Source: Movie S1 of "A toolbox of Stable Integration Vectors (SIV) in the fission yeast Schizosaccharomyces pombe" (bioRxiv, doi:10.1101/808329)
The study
The authors build vectors that insert foreign DNA into the S. pombe genome and use them to make strains carrying fluorescent probes for live imaging.

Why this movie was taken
To show the probes in living cells over time. It is a labelled montage, one strain or mix per panel; cyan is mTagBFP2, green is GFP/sfGFP, magenta is mCherry. Top left, three panels: mating mixtures with P-gamete (pmap3) and M-gamete (pmam1) promoters driving different cytosolic colours. Middle left: Atb2 (alpha-tubulin, microtubules) in three colours. Bottom left: CHD (Rng2 calponin homology domain) and LifeAct, both actin probes. Right: CRIB (GTP-bound Cdc42), RasAct (GTP-bound Ras1) and Pcn1 (PCNA, part of the replisome). Each panel has its own hour:min clock. All start at 00:00; the last printed times range from 01:55 to 10:50, so panels do not share one duration and some may hold their last image. Frame intervals and scale are not given.

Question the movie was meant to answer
Where is each probe's signal in the cells, and how do its distribution and brightness behave over time?

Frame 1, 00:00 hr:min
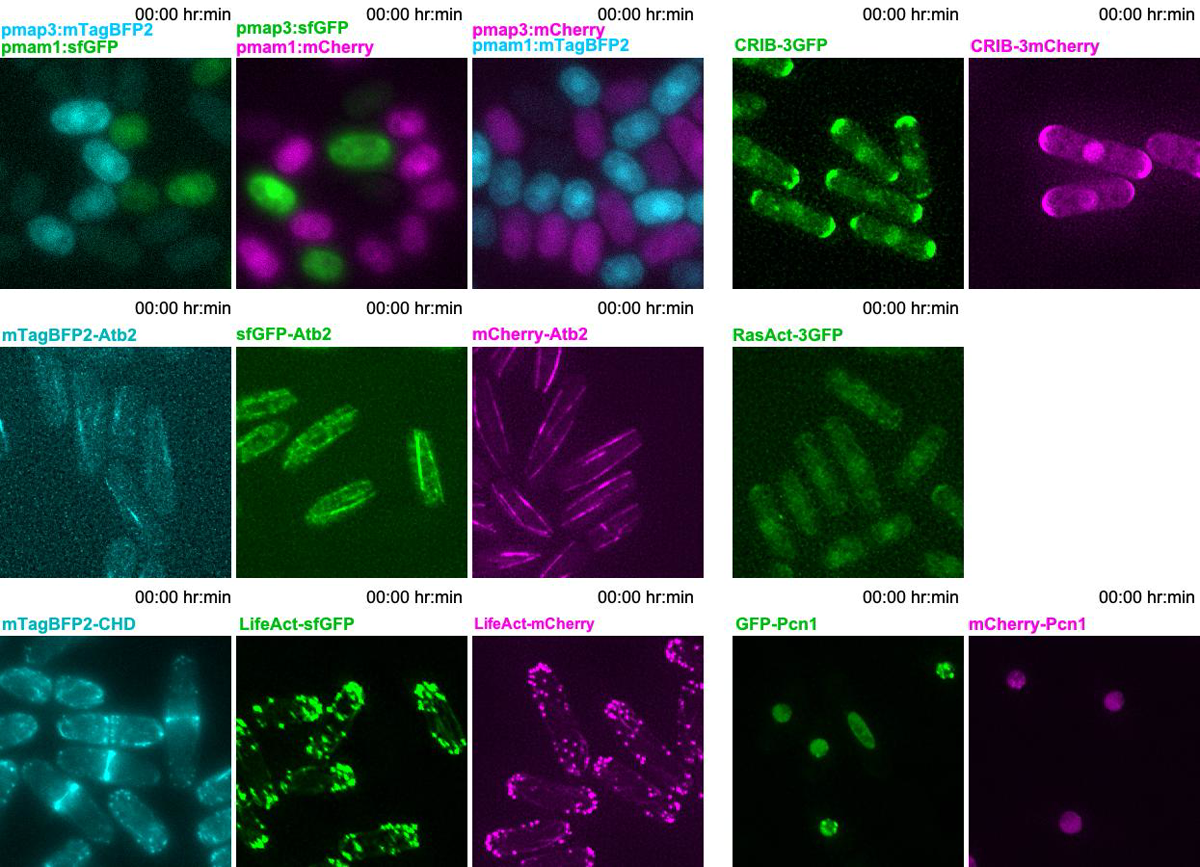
Fission yeast is a rod that grows at its tips and divides across its middle, and these strains each light up one part of that machinery. Active Cdc42 marks where the cell should grow, actin patches carry out endocytosis there, microtubules running lengthwise help position the growth machinery and the nucleus, and PCNA clamps onto DNA during replication. When starved, P and M cells switch on mating-type genes, exchange pheromones and, in mating pairs, fuse; active Ras1 takes part in pheromone signalling.

At the start, the mating mixtures contain short, rounded cells. The bright ones each show one gamete reporter, so the two types are distinguishable; others are nearly dark and have hardly switched on either promoter. No fused pair carrying both is evident. CRIB caps the poles, often both, so Cdc42 is active at growth sites; it also fills the nucleus, probably an unbound probe pool. RasAct is mostly diffuse, with little cortical enrichment. Atb2 forms long interphase bundles, faintest with mTagBFP2. LifeAct marks patches crowded at tips, while CHD also labels bands across several cell middles, consistent with division. Pcn1 is confined to nuclei: two GFP-Pcn1 nuclei are speckled, suggesting replication foci, two are more even, and one is stretched into a spindle shape, as in anaphase. The movie will test whether these patterns follow growth, division and mating.

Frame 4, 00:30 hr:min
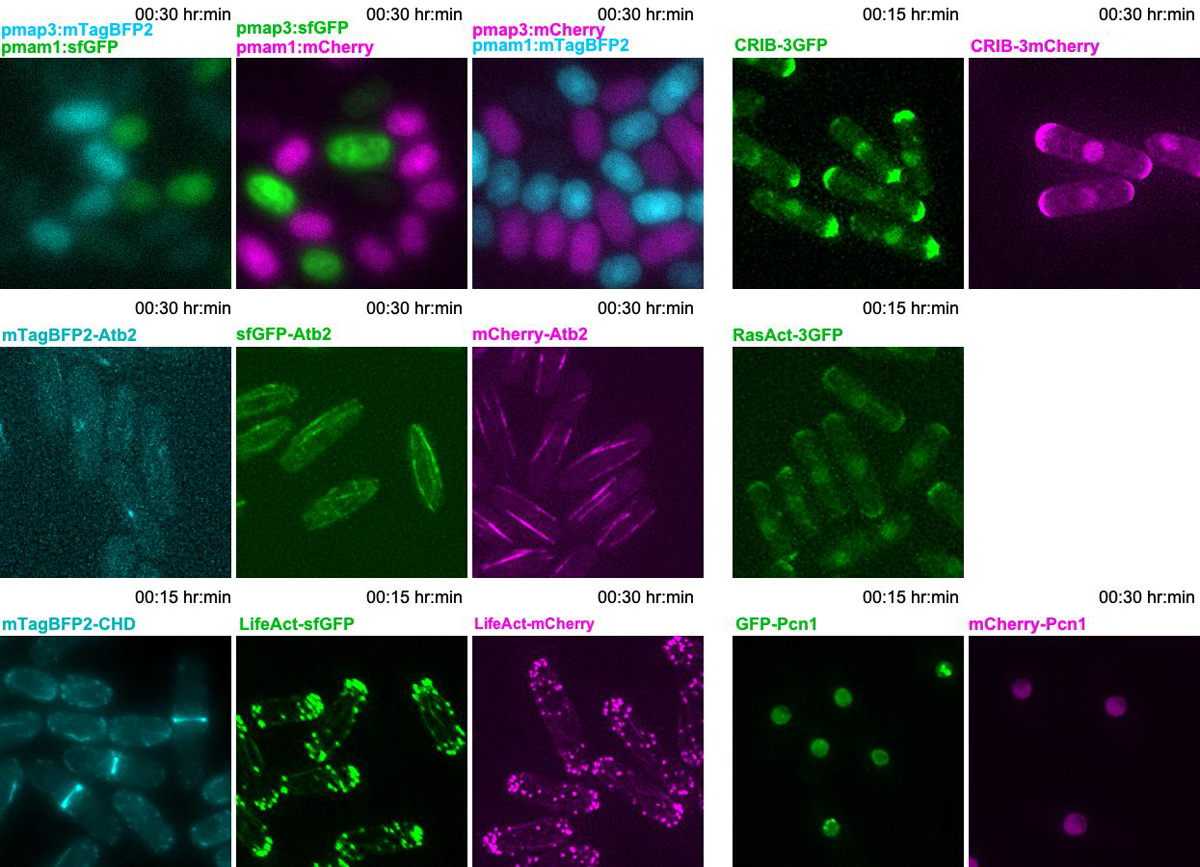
Division moves forward over 15 minutes in the actin and replisome strains. The elongated GFP-Pcn1 nucleus is two round nuclei by 00:05, and these then sit farther apart. This fits fission yeast's closed mitosis, in which the spindle elongates inside an intact envelope. Pcn1 stays in both daughters, while speckles persist in two other nuclei, probably still replicating.

CHD bands become sharper, and the central one shortens by about 40% across its cell, as expected of a constricting actomyosin ring. In a neighbour, the paired patch bands give way to two rounded ends, so its septum has probably been completed. CHD patches fade, perhaps from bleaching.

RasAct becomes enriched at cell ends and along the cortex while the signal inside the cells falls, indicating locally active Ras1; recovery from mounting or refocusing could contribute. CRIB-3GFP dims at one pole of a cell and brightens at the other, consistent with the competition between tips for Cdc42 known from other work. Microtubules rearrange between frames. The gametes remain unfused.

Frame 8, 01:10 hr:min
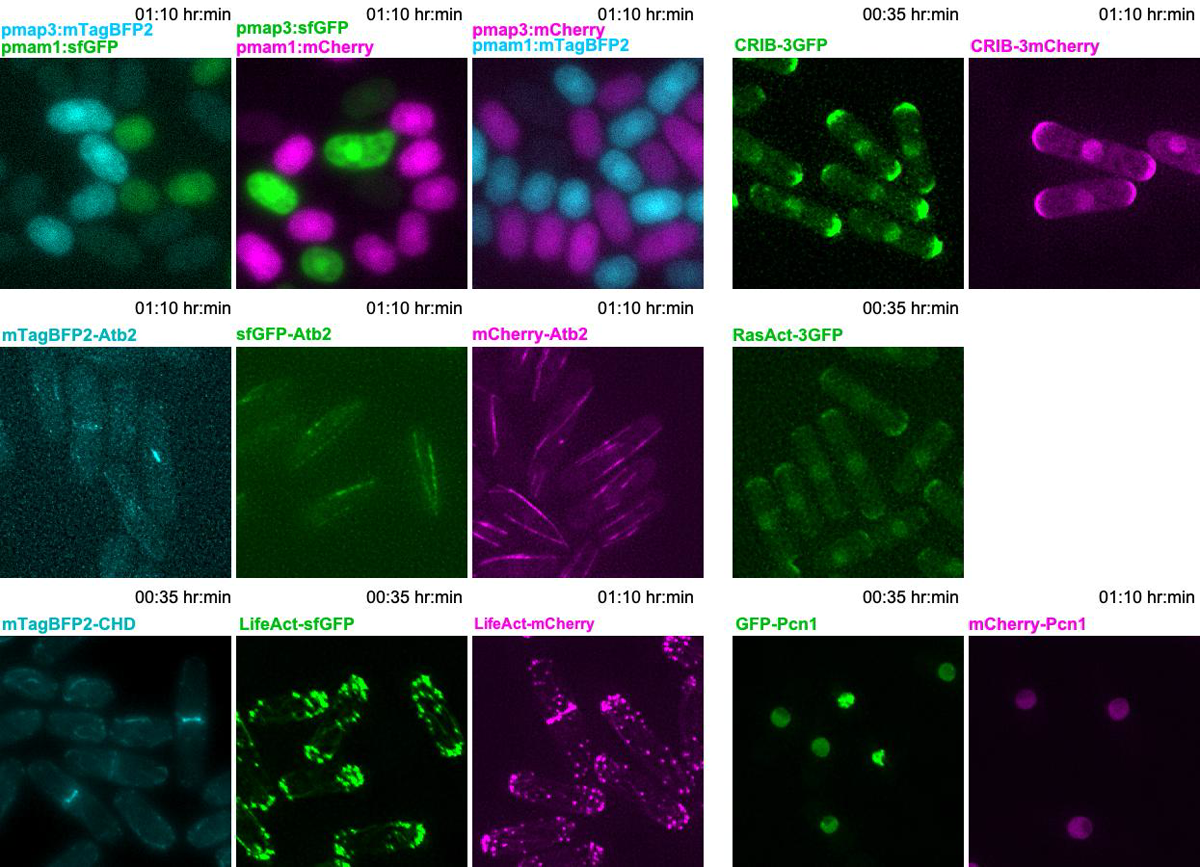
Several cells pass through mitosis, showing tubulin's switch from a cell-long scaffold to a chromosome-separating spindle. With mTagBFP2-Atb2, short bright bars appear in two cells by 00:40, elongate by 00:50 and span much of each cell by 01:00. At 01:10 the spindles are gone and one of these cells has a transverse medial array, probably the post-anaphase array, while another cell has a new short spindle. An mCherry-Atb2 cell has a short spindle at 01:00 that is longer at 01:10. sfGFP-Atb2 cells keep interphase bundles; their flicker is mostly focus.

A LifeAct-mCherry cell assembles a medial actin band by 00:50, and patches then begin to gather there, probably supporting septum building. The central CHD ring constricts and all but disappears by 00:35, and two others shorten.

The GFP-Pcn1 anaphase sisters become speckled together by 00:25, about 20 minutes after separating, while formerly speckled nuclei turn even. This fits S phase following mitosis closely, with earlier replication ending.

One P cell extends a projection toward an M neighbour, probably a pheromone response. M-cell pmam1:mCherry brightens, consistent with promoter induction, although sharper focus contributes; no fusion is visible. RasAct dims overall, but its enrichment at the ends persists relative to the cell interior, so active Ras1 stays localised there.

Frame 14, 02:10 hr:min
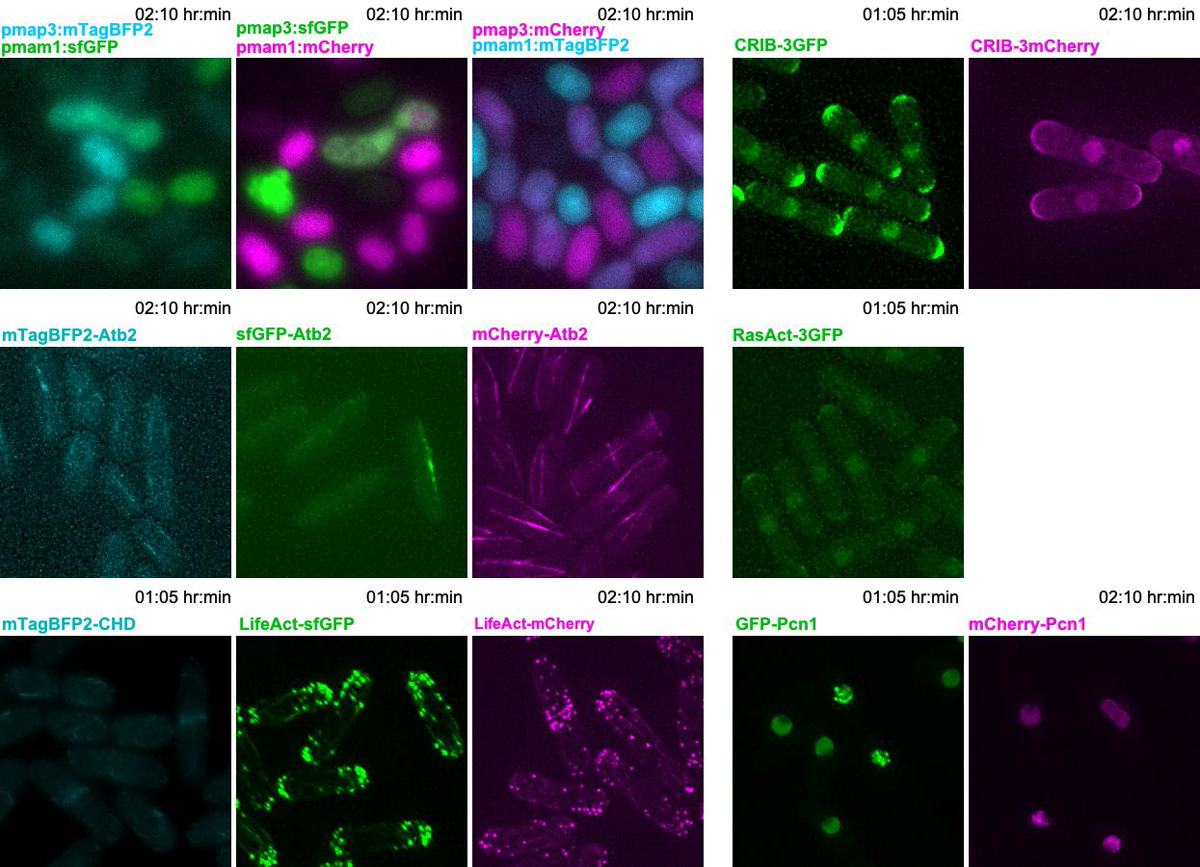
Mating reaches cell fusion, and the cytosolic reporters show it as content mixing. The pmap3:sfGFP cell that was projecting toward an M neighbour loses brightness between 01:20 and 01:30 just as that neighbour gains sfGFP. Dilution through a newly opened pore explains both changes, whereas bleaching or new expression would not. A pmap3:mCherry × pmam1:mTagBFP2 pair also mixes by 01:30 and several more by 01:50; a pmap3:mTagBFP2 × pmam1:sfGFP pair mixes by 01:40. In the first zygote a compact sfGFP-rich spot in each partner, probably its nucleus, moves toward the neck, and by 02:10 the two sit on either side of it. This fits the nuclear congression that precedes karyogamy. Another P cell becomes lobed, perhaps from several growth attempts.

In vegetative cells, an sfGFP-Atb2 cell forms a short spindle by 01:30-01:40, elongates it by 01:50 and shows a transverse medial array at 02:00, probably the post-anaphase array nucleated at the division site. An mCherry-Atb2 spindle elongates similarly.

One mCherry-Pcn1 nucleus has divided by 01:40 and both daughters are speckled by about 02:00, strengthening the link between mitosis and prompt S phase; another nucleus is now elongated in apparent anaphase. The GFP-Pcn1 sisters retain foci, now more dispersed, consistent with changing sets of active replication sites. CHD dims overall, probably from bleaching, and RasAct's cortical enrichment begins to weaken.

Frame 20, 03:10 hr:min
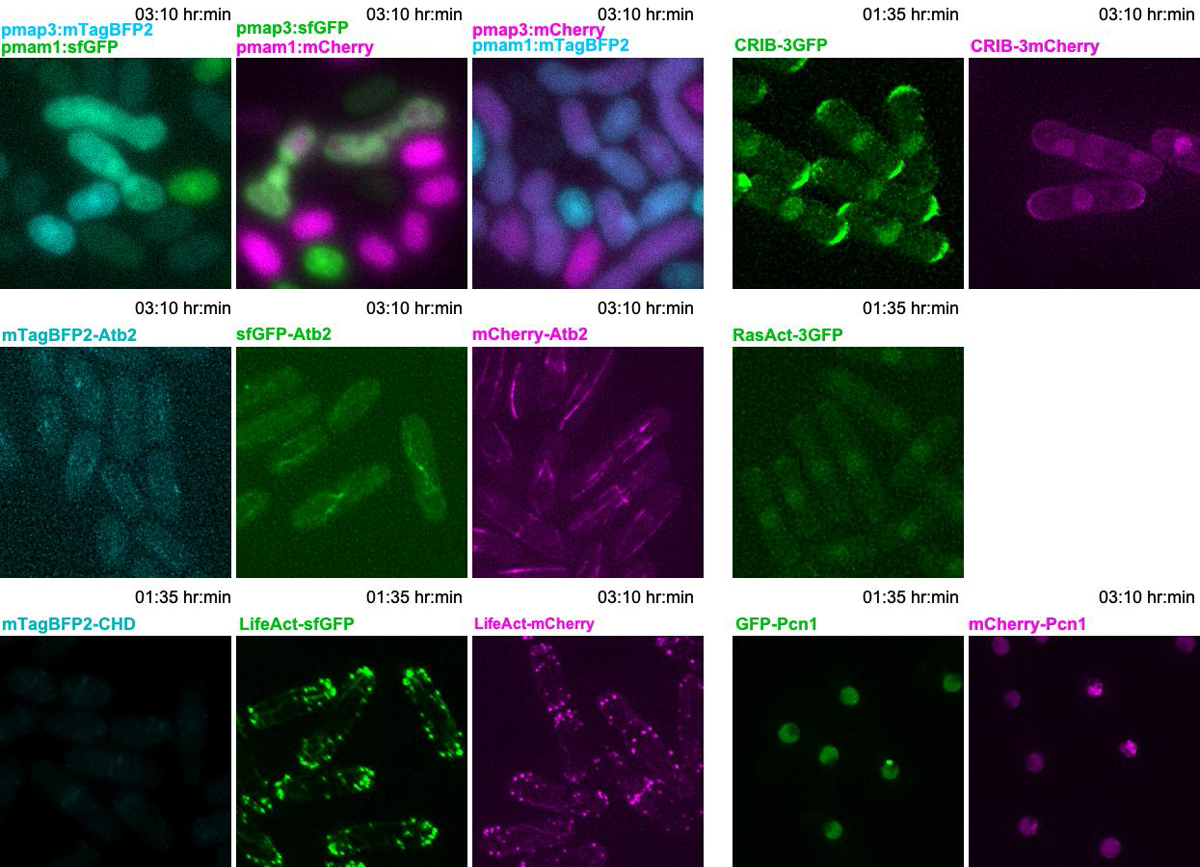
Mating continues with more fusions. The lobed pmap3:sfGFP cell dims abruptly between 02:30 and 02:40 as the M cell beside it gains sfGFP, so one of its projections evidently reached a partner. A pmap3:mTagBFP2 cell joins a pmam1:sfGFP neighbour through a neck at the same time. In the first zygote the two sfGFP-rich spots at the neck give way to one elongated body by about 02:50, probably the fused nucleus.

In vegetative cells, two sfGFP-Atb2 cells go through mitosis almost together: one has a short spindle and the other an elongating one at 02:30, both are long at 02:40, and medial arrays follow by 02:50. In the earlier divider, a gap now separates the daughters. A second LifeAct-mCherry cell forms a faint medial actin band at 02:40 that is sharp by 02:50.

Replication finishes in the GFP-Pcn1 sisters: many foci reduce to one or two by about 01:25, and by 01:35 only one nucleus keeps a spot, probably late-replicating DNA. The elongated mCherry-Pcn1 nucleus divides by 02:20 and its daughters are speckled by 02:40; another nucleus divides by 03:10.

One CRIB-3mCherry cell loses its tip caps at 02:20, gathers CRIB at its middle by 02:30 and is binucleate from 02:40, while its mononucleate neighbour keeps its caps, consistent with Cdc42 moving from tips to the division site. RasAct and CHD fade further, probably mainly through bleaching.

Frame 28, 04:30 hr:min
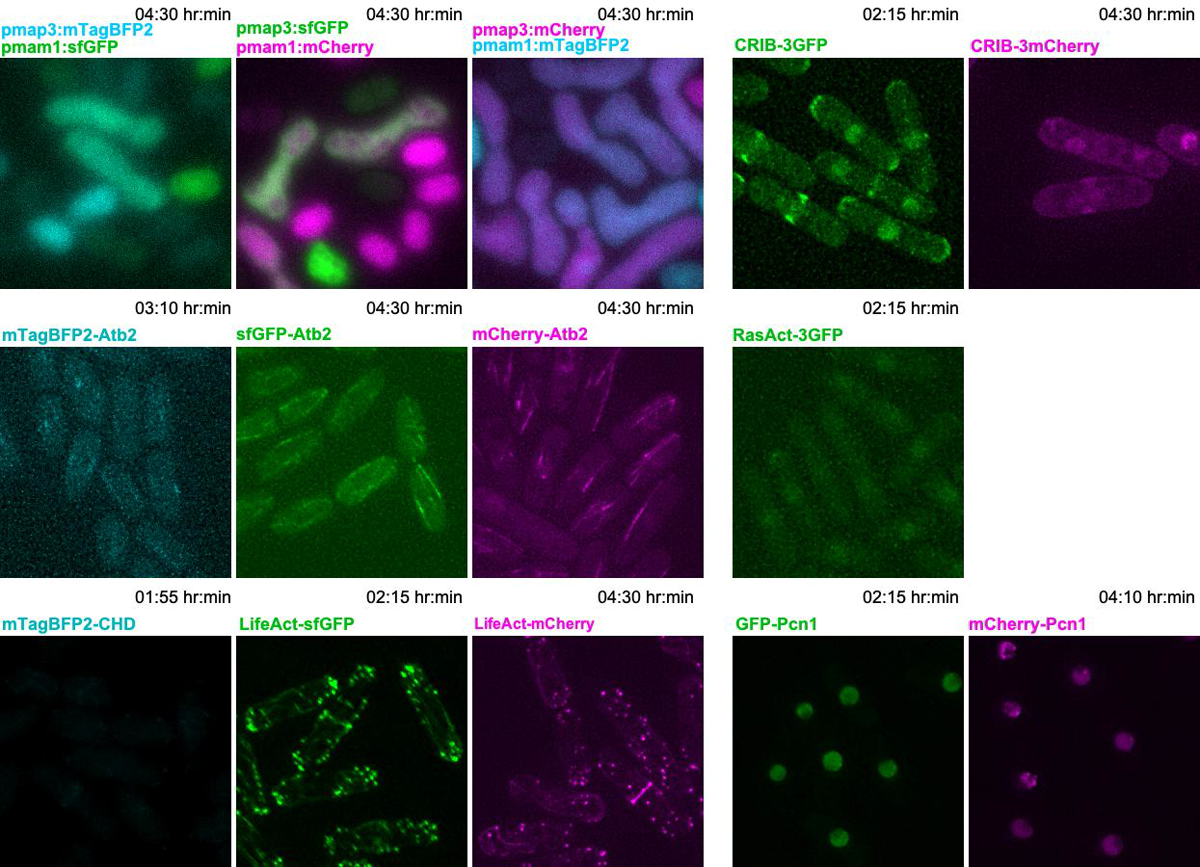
Mating pairs keep merging while new ones form. Between 03:50 and 04:00 a pmam1:mCherry cell loses mCherry and takes up sfGFP, so it has probably fused with a P partner outside the view. A pmap3:mCherry cell and its rounded pmam1:mTagBFP2 neighbour exchange contents between 04:10 and 04:20 but still differ at 04:30, so the narrow neck probably limits mixing. In earlier zygotes the necks widen and straighten, presumably through wall remodelling, and the sfGFP-rich body of the first zygote shifts along the cell between frames, consistent with horsetail nuclear movement, though sampling is coarse. One unfused pmap3:sfGFP cell becomes pear-shaped by 04:20, probably growing toward pheromone.

Among sfGFP-Atb2 cells, daughters separate and resume lengthwise bundles; another cell goes from a spindle at 03:20 to a medial array by 03:40. The LifeAct-mCherry band formed earlier stays at full width through 04:30, about 100 minutes in all. Other work times cytokinesis from spindle-pole separation to ring closure at about 41 minutes (PMC7661037), so this division is probably stalled.

A GFP-Pcn1 nucleus elongates at 02:00 and is two by 02:05; the last late-replicating spot is gone before that. Two speckled mCherry-Pcn1 nuclei become even, as others gain foci. CRIB-3GFP caps weaken as division starts: CRIB gathers at the middle of two cells by 02:10, and a binucleate one has a band at 02:15. The second CRIB-3mCherry cell does the same by 04:20. CHD, mTagBFP2-Atb2 and mCherry-Pcn1 now hold their last images.

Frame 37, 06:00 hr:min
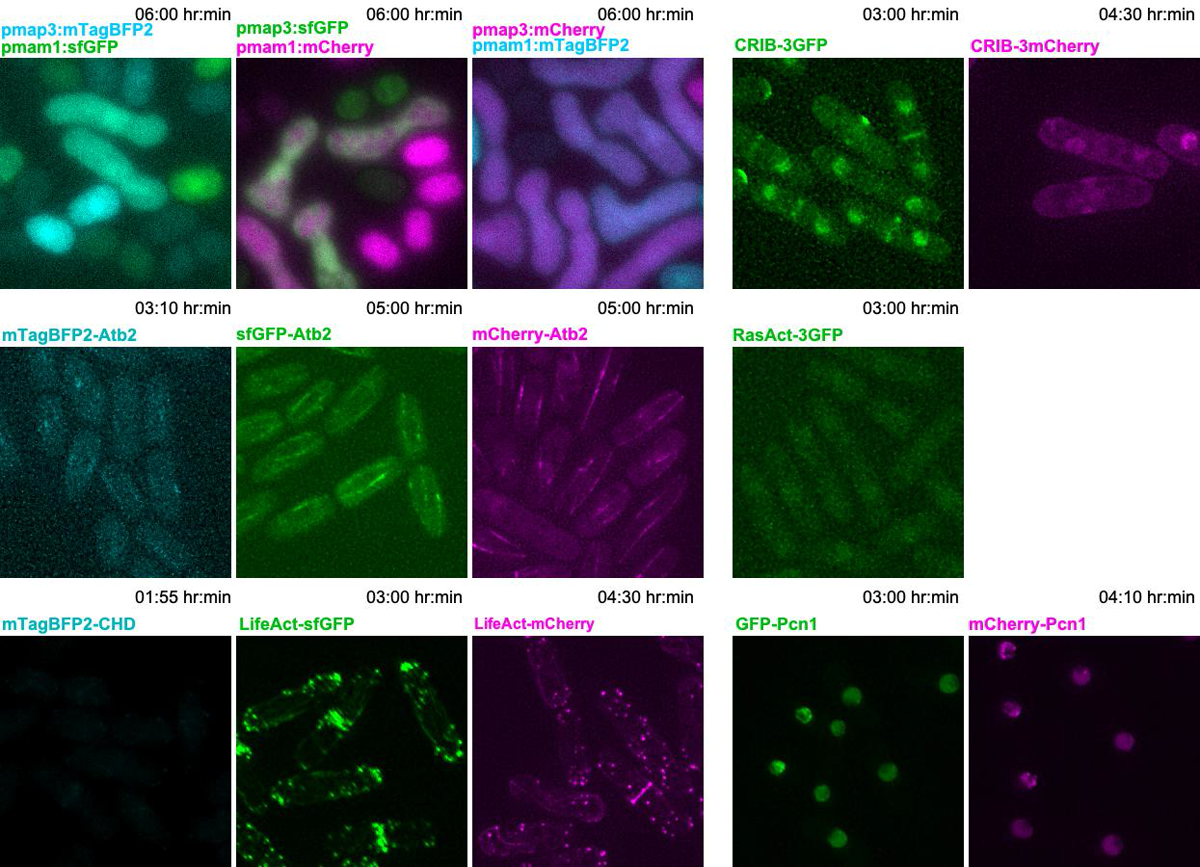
Active Cdc42 moves to the division site as cells divide. In CRIB-3GFP cells, tip caps weaken as CRIB gathers on the medial cortex, and transverse bands then form between paired nuclei: one from 02:15 to 02:30, two sharpest at 02:40-02:55, another at 02:45-03:00. By 02:50 all six cells in the main group show medial CRIB or paired nuclei, so the cap loss is chiefly mitotic. Cdc42 there probably directs secretion for septum building. LifeAct-sfGFP shows matching actin behaviour: two cells form medial bands by 02:20; one thickens into a patch cluster by 02:50, and the other persists to 03:00.

The two GFP-Pcn1 sisters formed at 02:05 gain foci by 02:25, again placing S phase about 20 minutes after nuclear division. The central nucleus elongates at 02:50 and is two by 02:55.

The pear-shaped pmap3:sfGFP cell fuses with its M neighbour between 05:00 and 05:10, losing sfGFP as the partner gains it. Their reporters still differ at 06:00, probably because the neck slows mixing; the pair that exchanged contents at 04:20 is only now nearly even. A faint pmap3:sfGFP cell finishes dividing by 05:00, and its two rounded daughters brighten as they switch on the promoter. Two neighbouring pmap3:mTagBFP2 cells remain unfused, as expected for the same mating type. Both remaining Atb2 panels hold at 05:00, and LifeAct-mCherry and CRIB-3mCherry at 04:30.

